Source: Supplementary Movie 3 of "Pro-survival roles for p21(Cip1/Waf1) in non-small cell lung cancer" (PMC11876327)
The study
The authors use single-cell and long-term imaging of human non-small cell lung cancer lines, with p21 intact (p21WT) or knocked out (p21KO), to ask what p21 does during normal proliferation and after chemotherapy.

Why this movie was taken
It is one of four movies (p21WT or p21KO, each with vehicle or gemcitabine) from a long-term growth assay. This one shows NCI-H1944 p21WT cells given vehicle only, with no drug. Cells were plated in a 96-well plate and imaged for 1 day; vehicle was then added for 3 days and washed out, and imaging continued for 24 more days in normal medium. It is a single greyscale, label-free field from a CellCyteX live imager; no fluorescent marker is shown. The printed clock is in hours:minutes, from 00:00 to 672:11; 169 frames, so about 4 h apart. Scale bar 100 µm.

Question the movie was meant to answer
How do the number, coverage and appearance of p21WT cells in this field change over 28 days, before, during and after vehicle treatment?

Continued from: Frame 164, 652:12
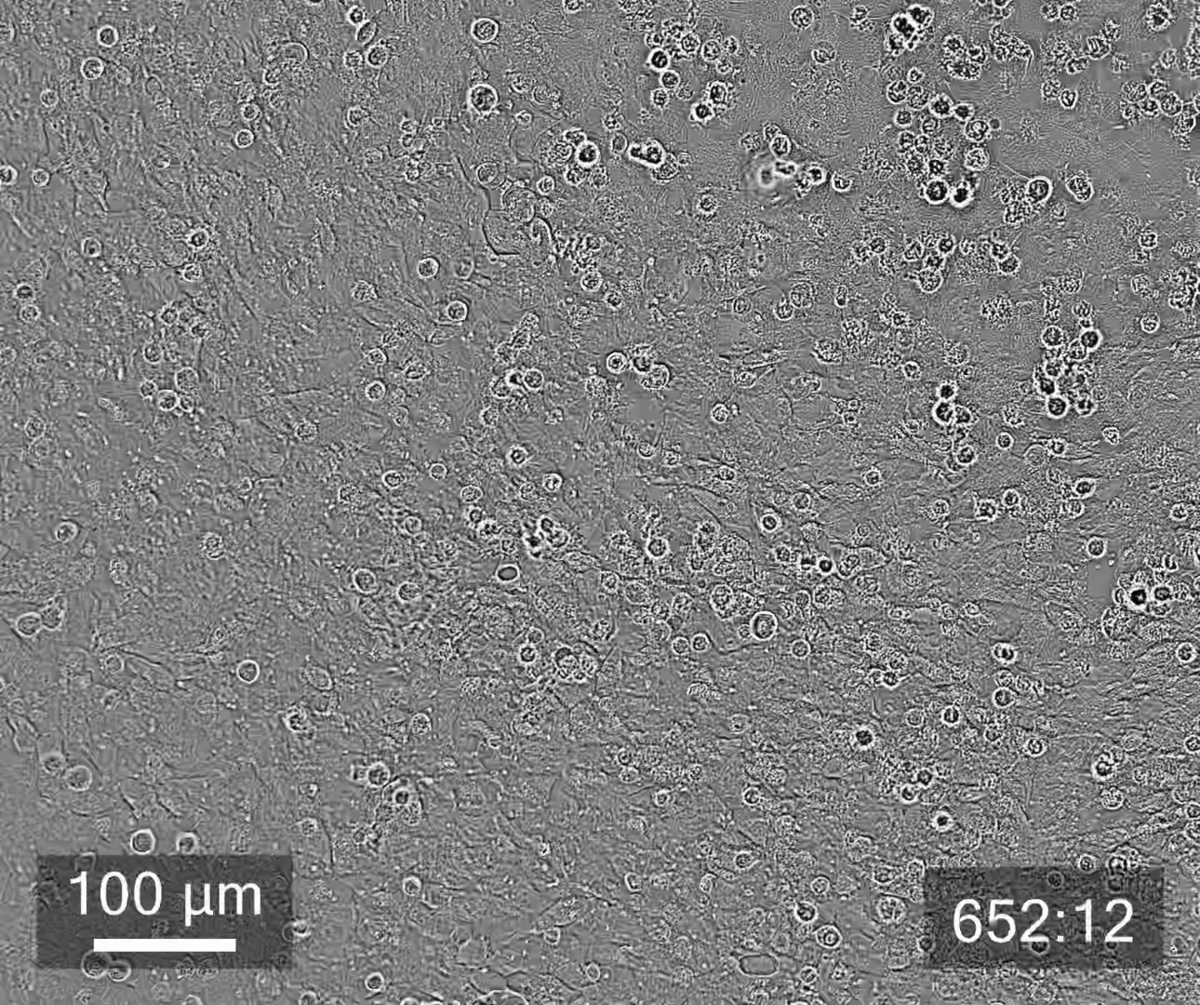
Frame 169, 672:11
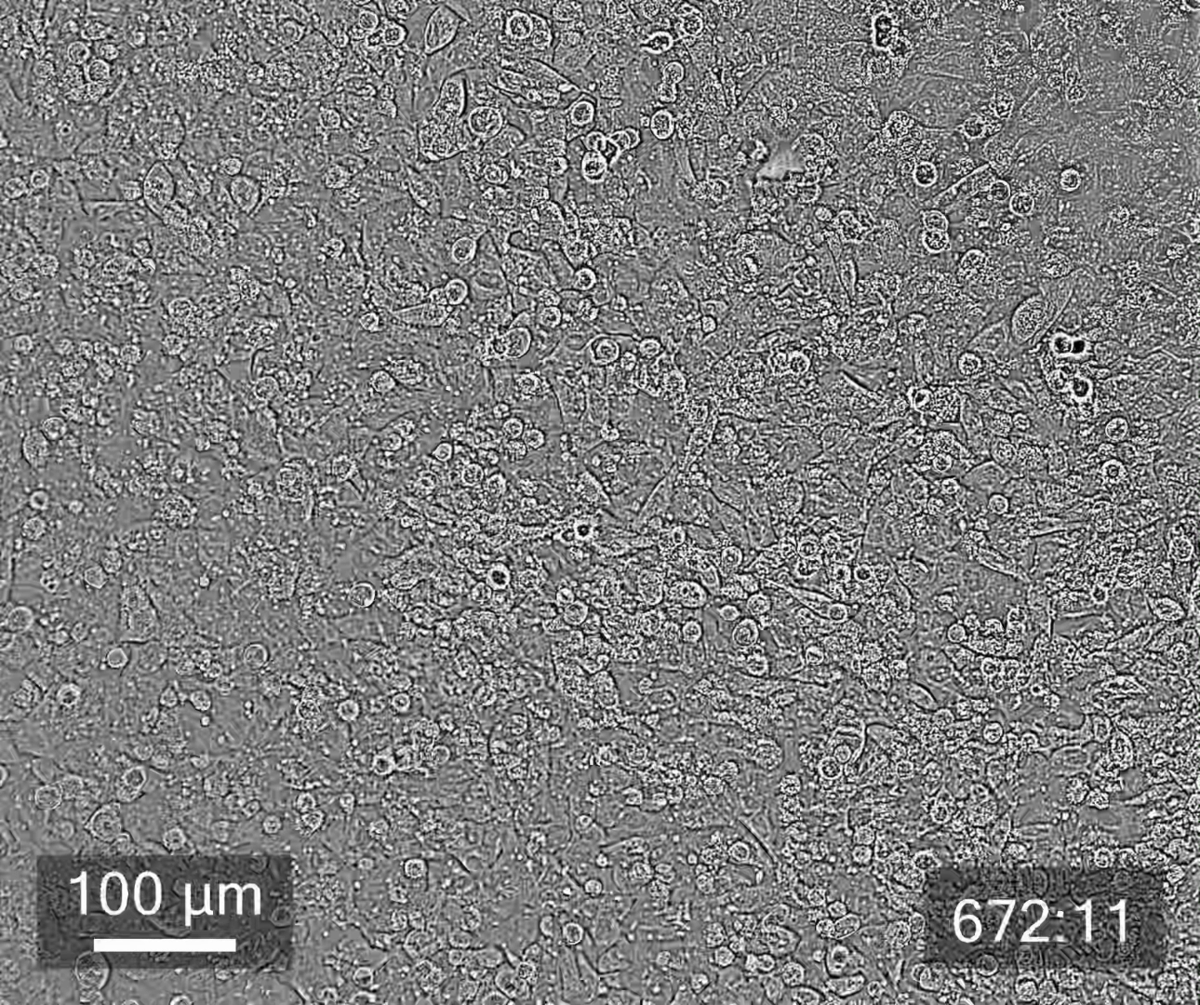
The population ends the movie dense and still broadly spread, while the loose clusters that crowded the upper right break up. They hold through 656:11, then mostly disperse by 660:12. The most durable one, near the right edge, dwindles from about eight cells to three or four by 664:11 and persists to 672:11, so weak adhesion varies from cell to cell. Drift, detachment and breakdown probably all contribute, and the abundant small granules by 672:11 fit debris from dying cells, although sharper focus also reveals them.

Spindle and lens-shaped cells stand out again from 660:12, and a broad cell with a tapered process becomes distinct beside the remnant clump. Many were therefore probably only hidden by focus at 652:12. Strongly haloed round cells do not return to their former number, which fits a real loss at 652:12, although weak halos persist to the end and leave its size uncertain.

Over 28 days, p21-competent cells filled the field in a little over three days, then sustained a crowded, shedding and remodelling layer. Smooth patches could still hide small gaps, and late division, p21 activity and any arrest remain unproven.

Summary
NCI-H1944 cells build an adherent epithelial sheet by spreading, migrating and dividing, while p21 can restrain cyclin–CDK activity. At 00:00, islands and single cells left slightly more than half of the substrate free. Islands extended thin edges and fused until only a few per cent was bare at 56 h; the last channel closed between 76 and 84 h. There was no visible pause when vehicle was added at about 24 h.

Crowding followed: round cells accumulated on the sheet from 56 h, and their persistent clumps suggest extruded, dying or loosely attached cells more than mitoses. Metaphase-like cells at 100:34 and 104:14 suggest that division outlasted confluence; mitotic-looking cells were scarce by 188:00.

The loose layer dropped abruptly at washout (96:00–100:34, by about half) and again between 264:37 and 268:24, probably through fluid exchange, and rebuilt each time. Apparent drops at 440:00, 448:00, 460:01, 556:02–560:01, 568:42 and 580:18 were mainly focal, because sharp images around them are dense. From about 452:00 the layer stayed dense and kept regrouping, probably through weak, reversible sticking, until it was abruptly redistributed and probably reduced at 652:12. At 672:11 the population was still broadly spread, with abundant granules that may be debris.

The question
The movie answers this partly. Coverage is clearest: somewhat less than half at 00:00, about three quarters at 24 h, nearly complete by 56 h and closed by 84 h, all before washout, and broadly kept to 672:11, although smooth patches could hide small gaps. Cell number clearly rose early, but overlap prevents counting after confluence, and round-cell number is not total cell number. Appearance changed from separate, spread cells (00:00) to a granular sheet carrying round cells (216:00), then a denser, more heterogeneous layer (620:11, 672:11). Focus changes limit late comparisons. One unlabelled vehicle field cannot show vehicle's effect, p21 activity or p21's role. The p21KO vehicle field (Supplementary Movie 5) starts at similar coverage and closes on nearly the same schedule, so early filling shows no obvious brake from p21. That is one field each, without markers.

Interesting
First, the loose layer rebuilt after both early losses. The p21KO vehicle field is abruptly disrupted at these same clock times, and again at 652:12, which supports plate-wide handling over a cell-driven event. The sheet may continually extrude or shed cells, balanced by death and detachment. I am fairly confident of the rebuilding, less of its source. Caspase and membrane-integrity dyes with nuclear tracking, plus replating of collected floaters, would separate dying from viable cells.

Second, spindle and lens-shaped cells recur. Many cells are narrow at 00:00 before the sheet closes, some are visible within it at 188:00 and in the following days, and they stand out again late (620:11, 672:11), so they are not a new late state. They could reflect stretching, migration, simple uncovering or partial epithelial–mesenchymal transition. Confidence is good that they exist, low on cause. E-cadherin and vimentin staining and sparse labelling with z-stacks would test this.

Third, clear round bodies were present by 88 h and gathered near the upper edge by 188:00. Some changed shape or vanished (one between 236:00 and 268:24), while another lasted through 280:12–364:01. They could be vacuoles, blebs or, because the cells are epithelial, fluid pockets lifted by ion transport. Confidence is moderate that they are fluid-filled, low on which. Membrane dye, confocal sections and ouabain would discriminate.

